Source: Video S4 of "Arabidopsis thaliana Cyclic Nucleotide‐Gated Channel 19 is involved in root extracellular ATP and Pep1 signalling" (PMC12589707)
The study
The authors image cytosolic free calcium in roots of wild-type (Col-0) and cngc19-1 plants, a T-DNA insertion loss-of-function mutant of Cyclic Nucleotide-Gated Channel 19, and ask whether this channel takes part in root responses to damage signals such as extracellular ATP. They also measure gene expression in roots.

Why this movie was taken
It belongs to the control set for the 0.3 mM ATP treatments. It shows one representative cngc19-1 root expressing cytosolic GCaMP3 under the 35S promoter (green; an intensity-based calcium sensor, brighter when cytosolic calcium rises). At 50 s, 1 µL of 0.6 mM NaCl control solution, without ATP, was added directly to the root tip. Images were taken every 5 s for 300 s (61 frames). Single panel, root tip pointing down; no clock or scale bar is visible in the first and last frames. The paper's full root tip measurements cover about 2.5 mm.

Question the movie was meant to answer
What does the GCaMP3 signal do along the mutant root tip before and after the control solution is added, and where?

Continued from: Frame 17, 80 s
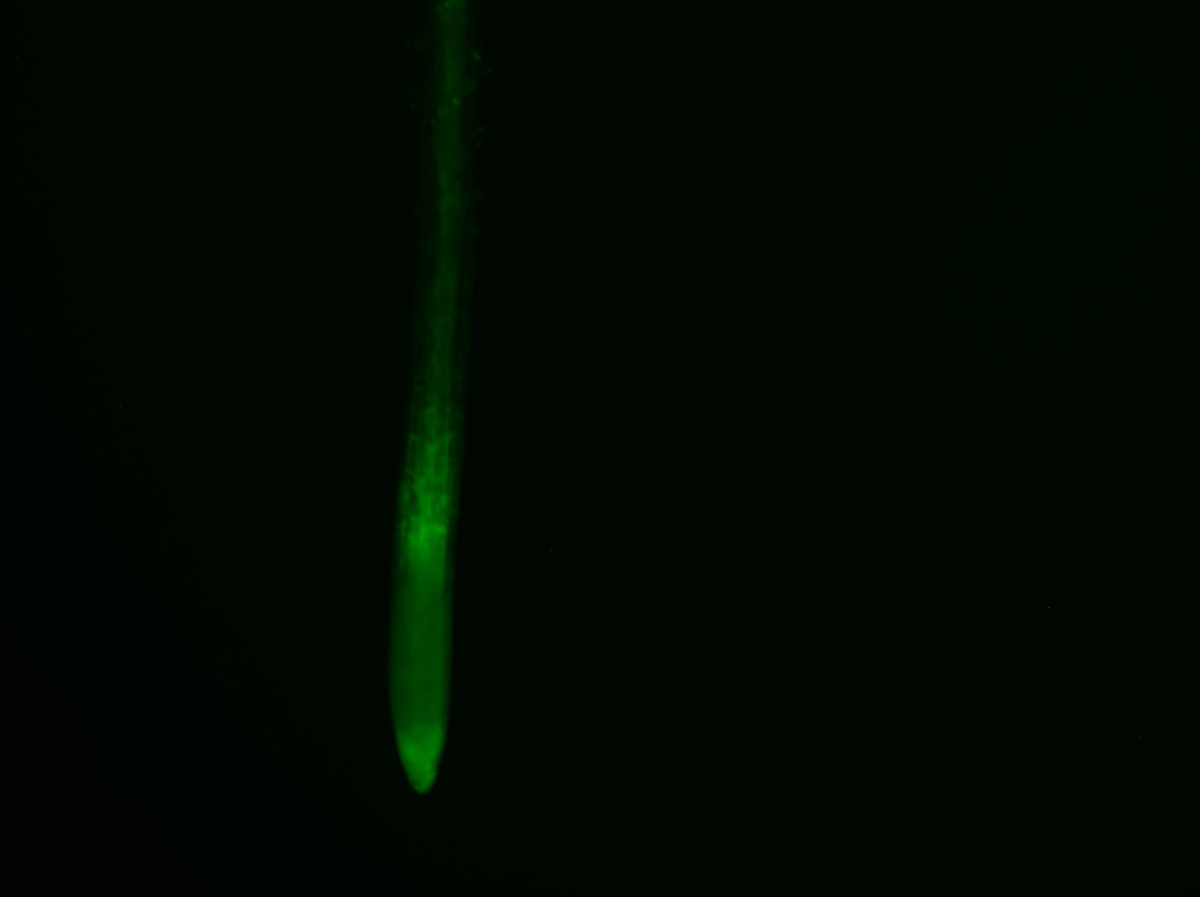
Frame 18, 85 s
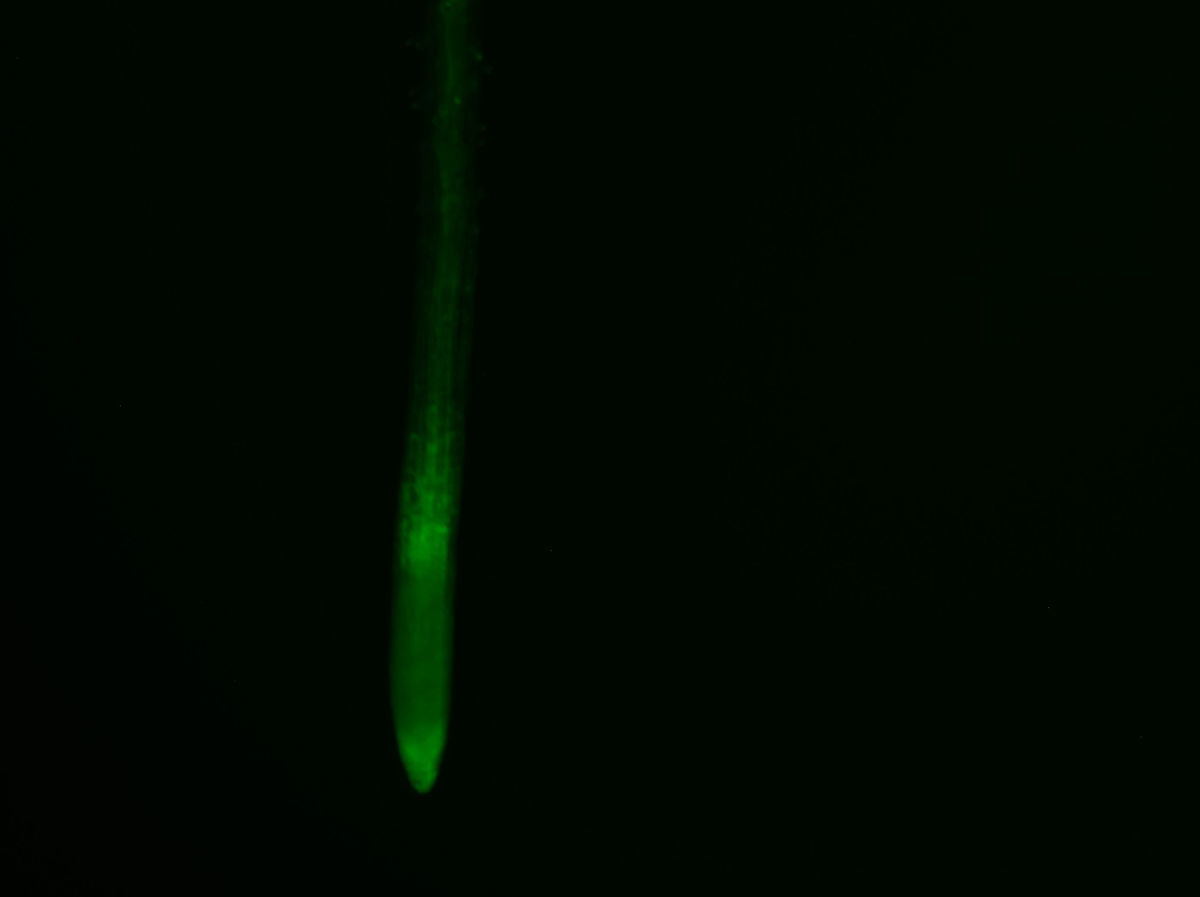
The mutant root still passes its calcium rise slowly tipward, and behind it older cells that had almost recovered begin to gain again. GCaMP3 brightens in the files just below the former edge, extending the responding zone by about a tenth of a root width, while the bright patches above hold position and dim. Root movement or blurred light therefore cannot readily explain the gain. Such slow recruitment, about 30 s after the first rise, fits a weak cell-to-cell relay or a slowly diffusing signal better than direct strain from the drop, though younger cells could simply respond later. Passage into these cells does not require functional CNGC19.

In the tissue between the elongation zone and the first root hairs, the fall has stopped and several files, including outer ones, brighten slightly for the first time since 60 s. That could start a second entry or release, or reflect outer files recovering from optical dimming by the liquid; one interval cannot tell. The oldest, hair-bearing tissue and the upper elongation zone keep fading. The cap and most of the meristem show no response of their own.

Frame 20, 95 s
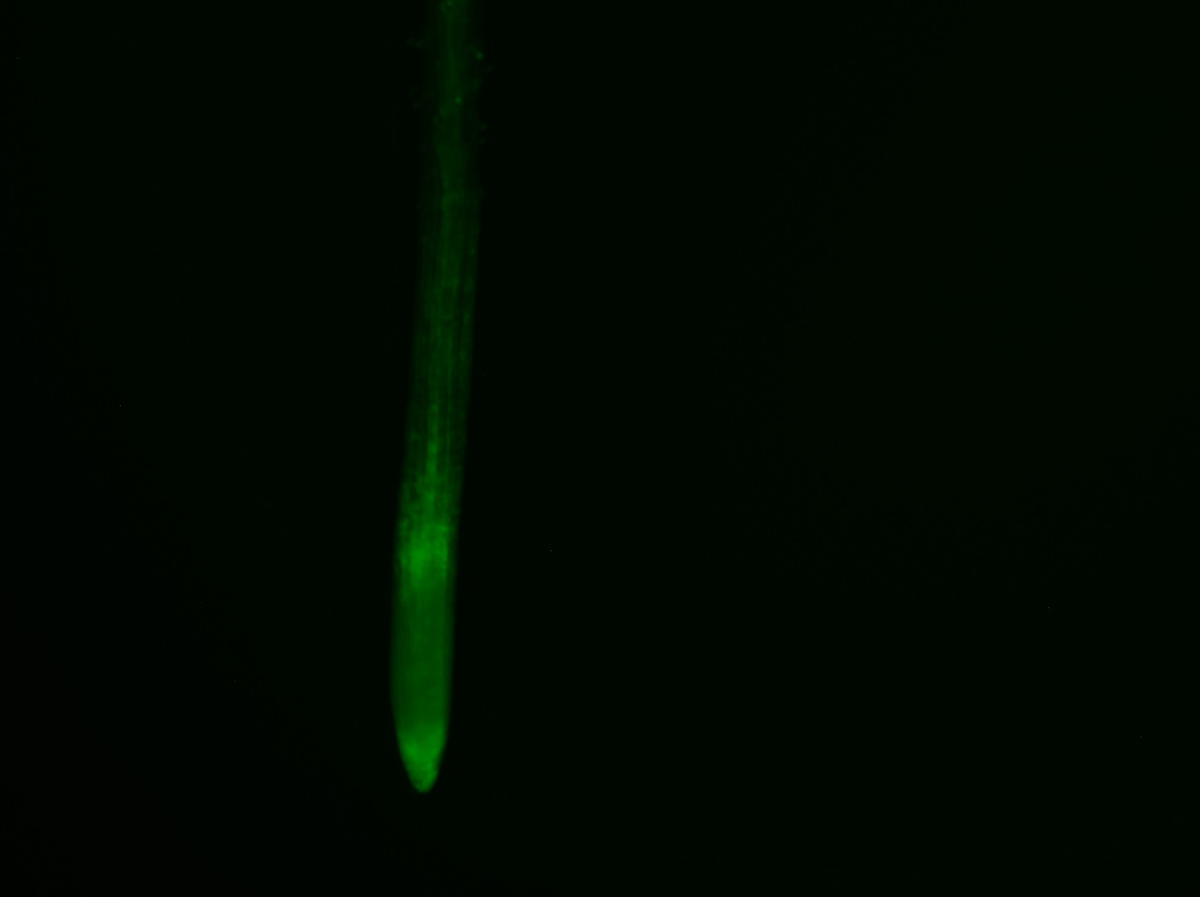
The mutant root now carries two calcium events: the first rise still creeps tipward as a narrow band, and a second rise is building in older cells that had nearly recovered. GCaMP3 brightens again between the elongation zone and the first root hairs, most strongly at the lower end, where it goes from about a third above its starting level at 85 s to over four fifths above it. Outer files that faded earlier light up along with the central ones. Optical recovery of dimmed outer files may contribute, but they now reach or exceed their level before the drop, while hair-bearing tissue further up stays flat.

In the tipward band, files that were brightest at 85 s dim while their lower neighbours brighten, and a patch on one flank stays level, so root movement does not carry the band. The front gains about a fifth of a root width in 10 s; for a root about 150 µm wide that is some 3 µm per second, far slower than the first spread. A weak relay, a diffusing signal or delayed responses in younger cells all remain possible, and none would need functional CNGC19. Cap and most of the meristem show no response of their own.

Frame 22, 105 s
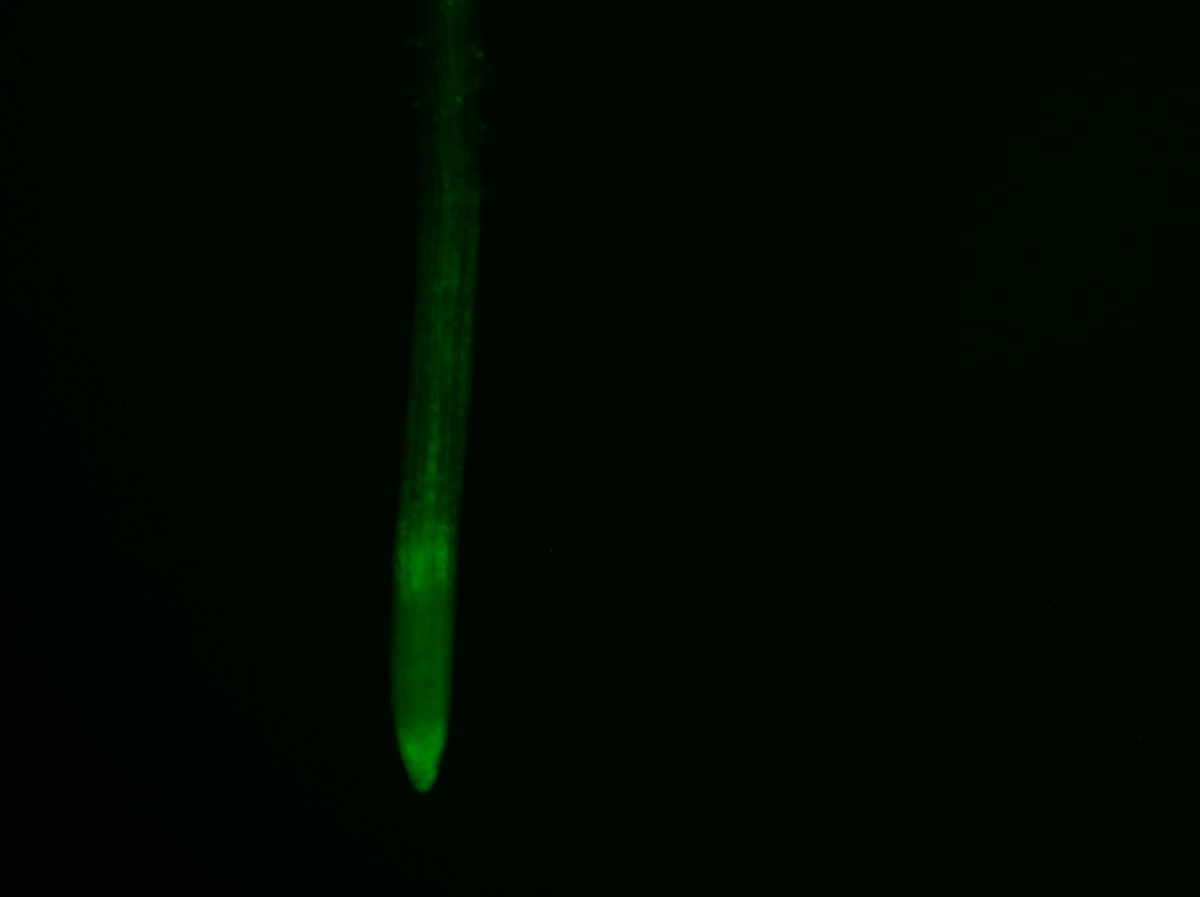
The mutant root's second calcium rise is now plain in the older tissue, while the first band near the meristem fades. GCaMP3 climbs over these 10 s to about twice its starting level between the elongation zone and the first root hairs, in outer as well as central files, and the upper limit of this brightening is moving toward the hairs. So large a gain beside a nearly steady cap cannot be a focus or illumination change. These cells had been activated and had recovered once, so their channels or stores must have become available again within about 40 s, all without functional CNGC19. A shootward signal or a later second response to the drop could both drive it.

In the tipward band, removal dominates: patches at its rear fade in place, so pumps and vacuolar exchangers are probably clearing calcium, and its peak is weaker. The front moves by about a tenth of a root width, against a fifth in the previous 10 s. A weakening peak with a slowing front fits a relay losing strength; a diffusing signal running down or less responsive younger cells would look similar. Cap and most of the meristem show no clear response.

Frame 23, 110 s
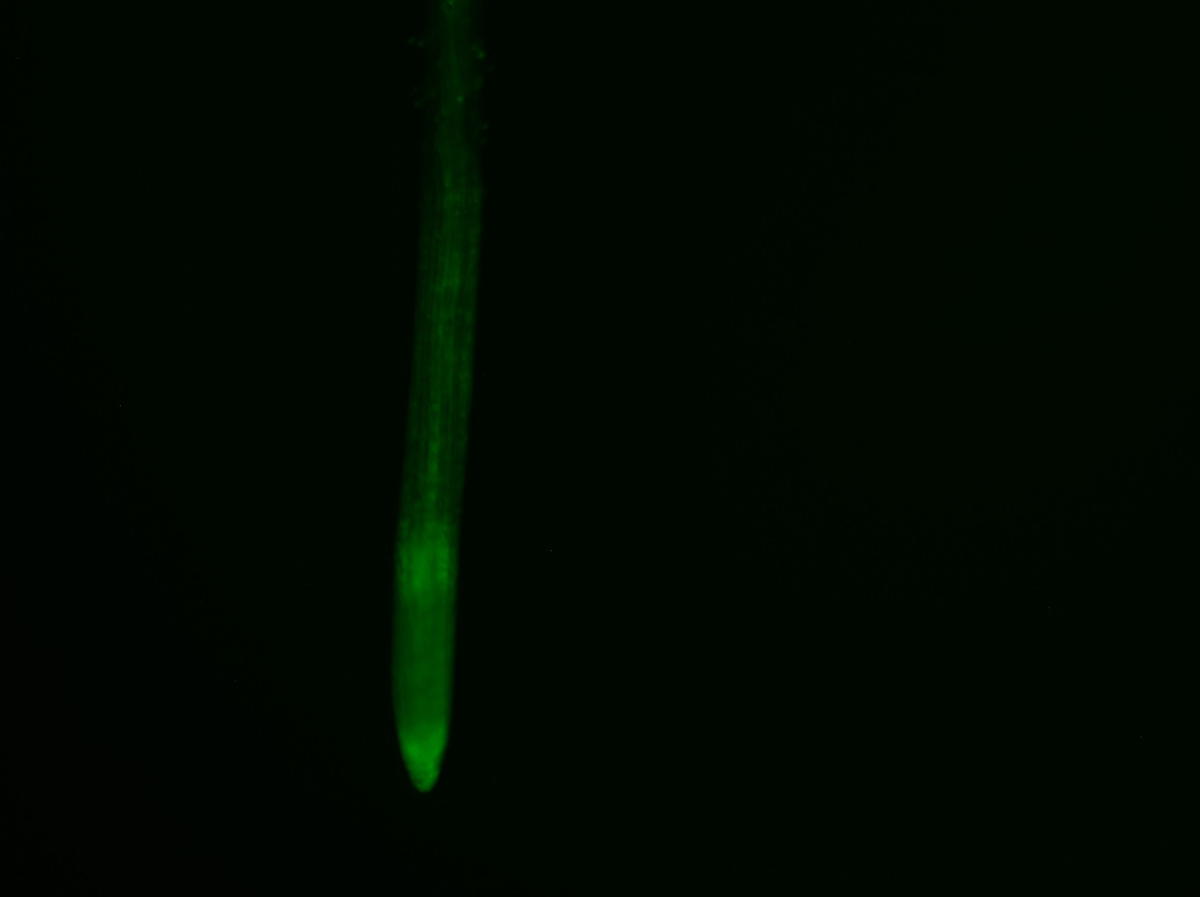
The mutant root's second calcium rise spreads on through the older tissue toward the root hairs, while the first band narrows near the meristem. Within 5 s GCaMP3 gains little at the lower end of the older zone, where it is close to its peak, and most near the first root hairs, which were late to join. The leading edge of the second rise thus travels shootward, away from the meristem, opposite to the first band. A relay along the cell files would do this, though cells could also respond at graded delays.

In the first band, the upper files dim both centrally and along one flank, and their patches fade in place. The files nearest the tipward edge stay about as bright as at 105 s. The band therefore narrows mainly because older cells drop out, with almost no recruitment of new ones. This again fits each cell running its own timed transient: pumps and vacuolar exchangers probably dominate where the rise came earlier, while entry or release still roughly matches removal in the last responders. The cap and most of the meristem show no clear response.

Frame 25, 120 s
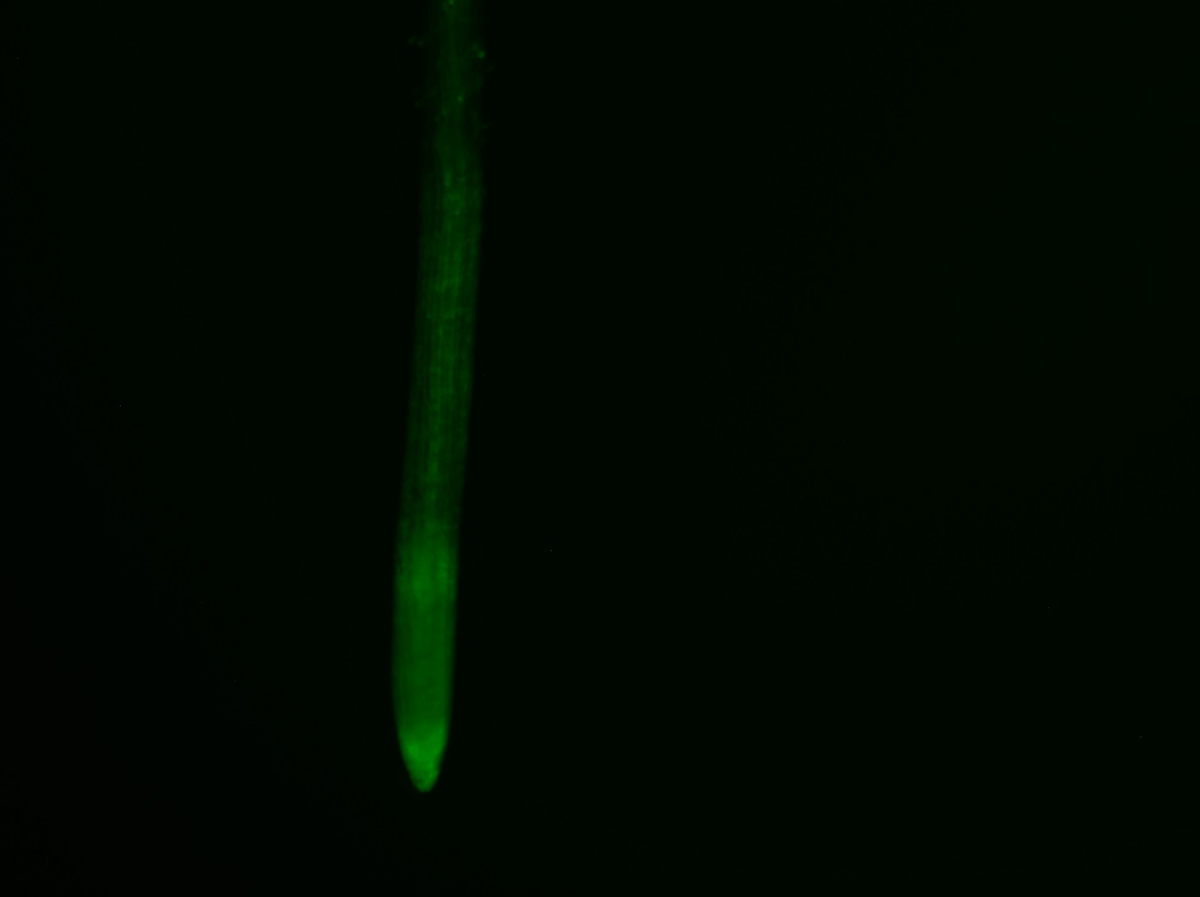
The mutant root's second calcium rise strengthens and moves further shootward, while the band near the meristem now recovers across nearly its whole length. In the older tissue GCaMP3 is level at the lower end but climbs steeply just below and among the first root hairs, where it passes twice its starting level. Outer and central files rise together there, so the response involves epidermis and probably deeper layers.

Near the meristem the band fades stepwise at 115 and 120 s, most strongly in the rear files, and the youngest bright cells now dim too. One flanking file stays brighter near the tipward edge, so neighbouring cells are not recovering in perfect step. The cap keeps its brightness, arguing against a general loss of light or focus. Pumps and vacuolar exchangers probably drive this clearance while entry or release continues higher up the root, so the two zones are regulated separately. Below the band, the upper meristem gains slightly more than the cap, a hint that weak recruitment continues. All of this proceeds without functional CNGC19.

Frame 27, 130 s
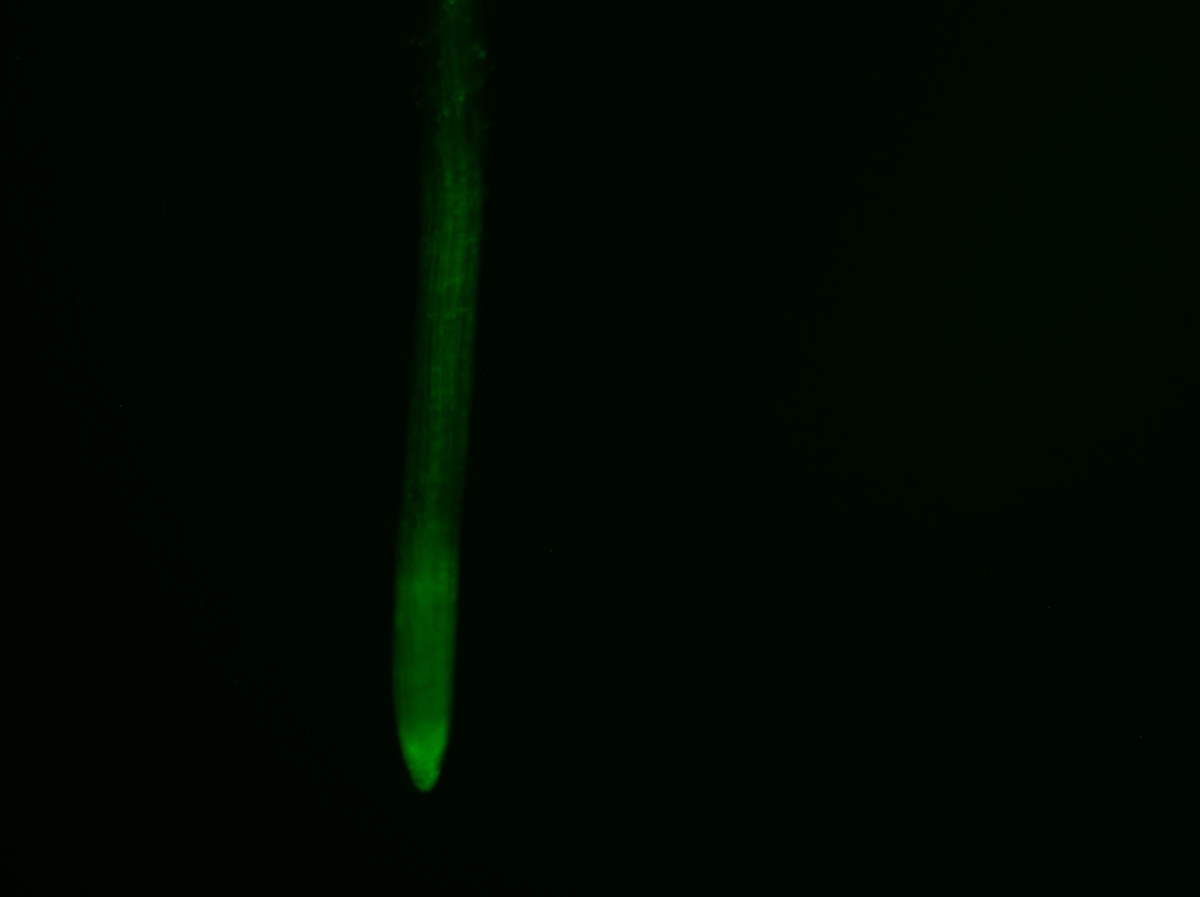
The mutant root's second calcium rise nears its height: just below the first root hairs GCaMP3 is almost three times its starting level, and hair-bearing tissue above is now rising as well. At the lower end of the older zone the signal holds, and toward the elongation zone it has begun to fade, so the peak is travelling shootward. The spread covers about a tenth of a root width per second, roughly 15 µm per second for a root about 150 µm wide, several times faster than the tipward creep. That pace fits relay between cells, perhaps through calcium-triggered release or a wall-borne signal, but graded delays are possible.

The first band keeps fading from its rear, and its flanking patch dims nearly in place, so that late file is recovering too. Elongating cells behind it are almost back to their starting level, leaving a quiet gap between the two active zones. At the tipward end, upper meristem cells brighten by more than the cap or lower meristem, so the first rise is probably still entering them weakly. Removal by pumps and vacuolar exchangers needs no functional CNGC19.

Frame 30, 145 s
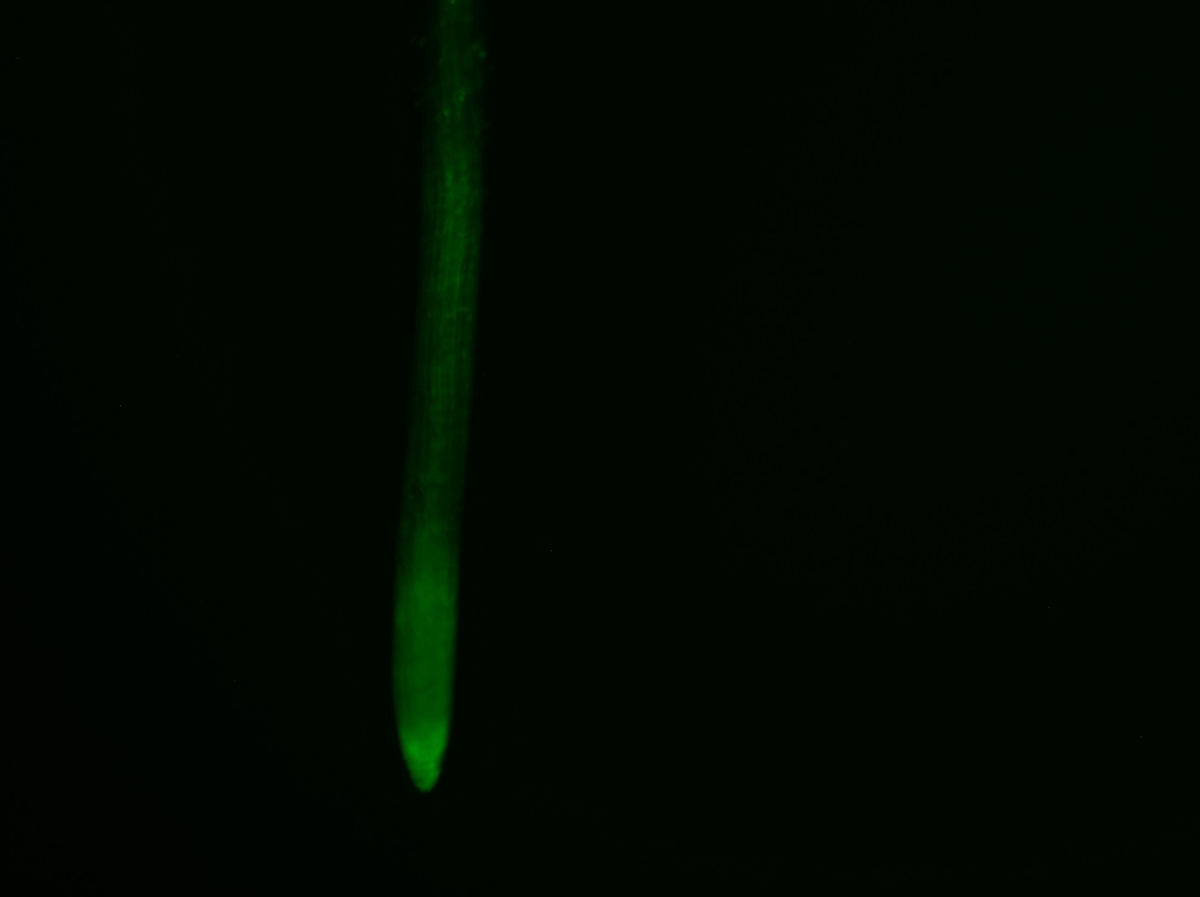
The mutant root's second calcium rise has passed its peak in most of the older tissue and lives on at its shootward end. From 130 to 145 s GCaMP3 turns down just below the root hairs, while hair-bearing tissue above still climbs to about twice its starting level. Cells thus rise and recover in shootward order, as they did tipward during the first event. The two spreads leave a quiet stretch of elongating cells between them, now back at its starting level.

Near the meristem the old band loses its outline nearly in place and fades gradually, as expected if pumps and vacuolar exchangers slightly outpace a dwindling influx or release. The tipward edge has softened into the upper meristem, where the signal stands over a quarter above its start, against about a tenth in the cap and lower meristem. That excess cannot be a shared change in light, so a weak, late calcium rise probably has entered upper meristem cells. A very slow relay or diffusing signal would fit, as would delayed responses in younger cells.

